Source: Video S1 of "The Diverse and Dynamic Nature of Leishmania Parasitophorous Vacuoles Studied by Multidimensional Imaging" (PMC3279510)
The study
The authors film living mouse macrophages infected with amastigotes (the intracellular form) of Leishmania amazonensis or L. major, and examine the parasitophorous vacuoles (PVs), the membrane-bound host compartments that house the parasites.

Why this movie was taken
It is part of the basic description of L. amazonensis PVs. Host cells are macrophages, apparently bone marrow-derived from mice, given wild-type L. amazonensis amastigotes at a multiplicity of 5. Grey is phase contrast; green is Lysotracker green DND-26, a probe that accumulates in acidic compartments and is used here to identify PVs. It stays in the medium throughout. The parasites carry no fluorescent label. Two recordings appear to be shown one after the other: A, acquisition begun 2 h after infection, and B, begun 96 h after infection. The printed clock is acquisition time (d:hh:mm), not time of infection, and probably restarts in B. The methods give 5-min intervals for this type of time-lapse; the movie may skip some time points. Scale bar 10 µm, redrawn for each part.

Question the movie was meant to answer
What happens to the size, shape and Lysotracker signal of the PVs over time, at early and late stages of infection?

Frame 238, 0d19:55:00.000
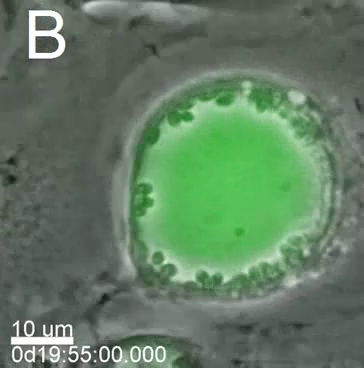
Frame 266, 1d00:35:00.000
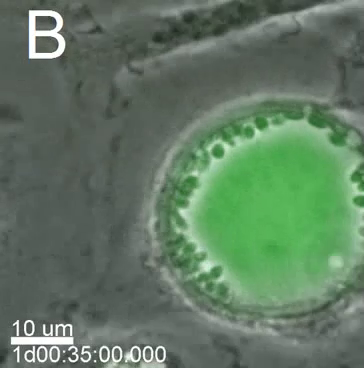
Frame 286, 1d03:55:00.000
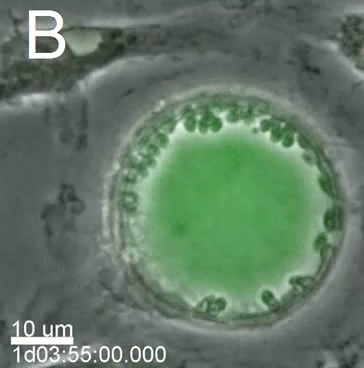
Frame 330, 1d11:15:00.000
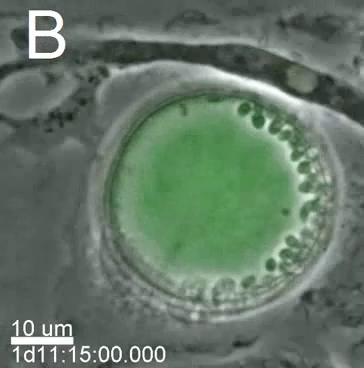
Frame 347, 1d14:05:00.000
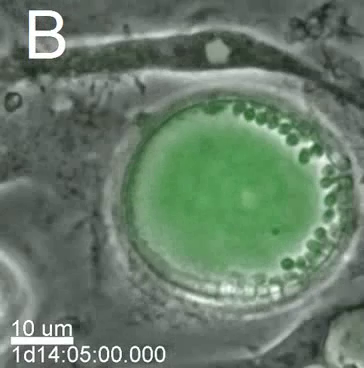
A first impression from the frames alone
Amastigotes become stably polarised to one flank of a shared PV. Seen: a lining spread around most of the rim at 1d02:25 is gathered on one flank by about 1d10:45, and stays there to 1d14:05, while much of the opposite rim is nearly bare. Earlier bare arcs were refilled. Inference: the late PV may have a stable polarity, such as a preferred contact site, a membrane-supply side or a stalled membrane flow. Tilt that hides parasites remains possible.

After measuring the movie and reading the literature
Crowded parasites leave one vacuole side bare
In the one giant Leishmania amazonensis vacuole filmed, the visible parasite lining creeps mostly clockwise round the rim for about a day along with a parasite-free sector, then slows almost to a stop while that sector widens, leaving the visible parasites on one flank.

This is one vacuole, in one plane. Three tests that the mechanism needs (3D coverage, a marked vacuole wall, a second vacuole) cannot be run on these files; the three other movies opened do not show the parasites.

Recording B follows a giant L. amazonensis vacuole, about 30-35 µm wide, with amastigotes on the inside of its wall. The first reader saw the lining gather on one flank late in the film. That is correct. With detection checked by overlay, the one-sidedness index has block medians of 0.12-0.34 until frame 305, then 0.46-0.68. It exceeds 0.4 in 40 of 40 frames from 308 to 347 (6.5 h); no earlier run lasts more than 3 frames.

The history differs from the first reading. The bare flank is the widened form of a bare sector traceable back to about frame 184, when it faced right; over about 27 h it moved clockwise by roughly 180 degrees. Part of this path, frames 224-276, is often cut by the image edge, so continuity there rests on uncut frames and the eye. Of two bare arcs followed, one persisted and one refilled.

Rim correlation gives about 450 degrees of net clockwise drift between frames 118 and 306, then almost none. The drift is not always that of a rigid sheet: sector speeds disagree at 118-140 and 257-280, and at 200-257 clockwise steps are only half of all.

The gap widened because the upper edge kept moving (17-26 degrees per hour at 306-318) while the lower side hardly moved. The detected count held at 37-42 up to frame 323 as the gap opened, which favours gathering. Against it, spacing between neighbours did not tighten, the count fell to 29-32 at 329-335, and bright phase-reversed parasites appeared at the lower rim. Tilt contributes and may be the main cause.

The cause is untested. Anchored amastigotes carried by a moving wall or a turning vacuole is an inference; the host band outside drifted far less. A link to thick host cytoplasm is suggested by eye but failed my measurement.

The paper uses this recording only for modest late enlargement. Its fixed Fig 1A already shows an uneven lining, without comment; Figs 2 and 3 do not plot parasite position. What remains new is the movement, the lasting gap and the late widening, not found in the passages read or in seven searches. Three-dimensional time-lapse with labelled parasites and a photomarked wall would decide between rotation, sliding and tilt.

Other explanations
1. Tilt or out-of-plane rotation of an unevenly lined sphere, about 35% as main cause. For: count drops at 329-335; phase-reversed bodies at 260-300 deg; spacing unchanged; PV caps not visible. Against: count holds at 37-42 while the gap first widens (311-323), and the 100-240 deg sector shows green up to the wall without blurred parasites. The wall-sharpness test was not decisive.
2. Fixed host-cell polarity (thick organelle side bare), about 8%. For: by eye in frames 182-198 and 270-298; nuclei near the bare side in fixed Fig 1A. Against: my test gave no specific zero-lag relation (r = -0.15 overall, -0.02 and -0.01 at 118-160 and 161-220, -0.35 at 221-280, -0.19 at 281-347), with contamination from neighbours.
3. Pressure from the elongated neighbour at upper right from about frame 286, about 4%; not tested.
4. Detachment or death on one side, <2%: no accumulating debris seen.
5. Detector, crop or splice artefact, <2% for the late state: overlays agree, no splice in 297-347, PV uncut at 281-347.

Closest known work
Nearest: PMC3279510 (source, opened): same uneven wall-bound lining in one fixed PV (Fig 1A) and posterior-pole binding. Left as new: movement of the lining over time, persistence of the bare sector, late widening, in one PV.
PMC2998430 (passages opened): live L. amazonensis PVs fusing with L. major PVs; nothing on lining drift or a bare sector in those passages.
PMC7297907 (passages opened): review citing delta-amastin knockdown in L. braziliensis reducing attachment to the PV; bears on anchoring only.
PMC11981147 (passages opened): VAPA on communal PVs; no one-sided lining in those passages.
PMC8855065 (passages opened): communal PVs in adipocytes; no lining polarity in those passages.
PMC2562527 (listing only, not opened): LYST/Beige and PV size.
Seven searches found no rotation or one-sided lining of Leishmania PVs; titles and abstracts of open papers only, so older ultrastructure work may hold static crescents.

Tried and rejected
First detector (difference of Gaussians, poor ellipse) marked wall and lumen edges and was discarded. Host granularity against parasite density: no specific zero-lag relation, contaminated by neighbouring cells. Wall sharpness as focus test: about 7 in the bare sector against 10-11 at 250-300 deg, the direction expected for poorer focus, but parasite edges inflate the lined side, so not decisive. Nearest-neighbour spacing did not shrink (12.5-13.4 px), so packing is not tighter locally; angular density may rise through filled gaps or stacked rows, and also depends on the threshold for 'occupied'. Rigid rotation of the whole cell: the host band gives -96 deg against -465 for the rim. Many frames within 224-276 are cut by the image edge and are not used for R.

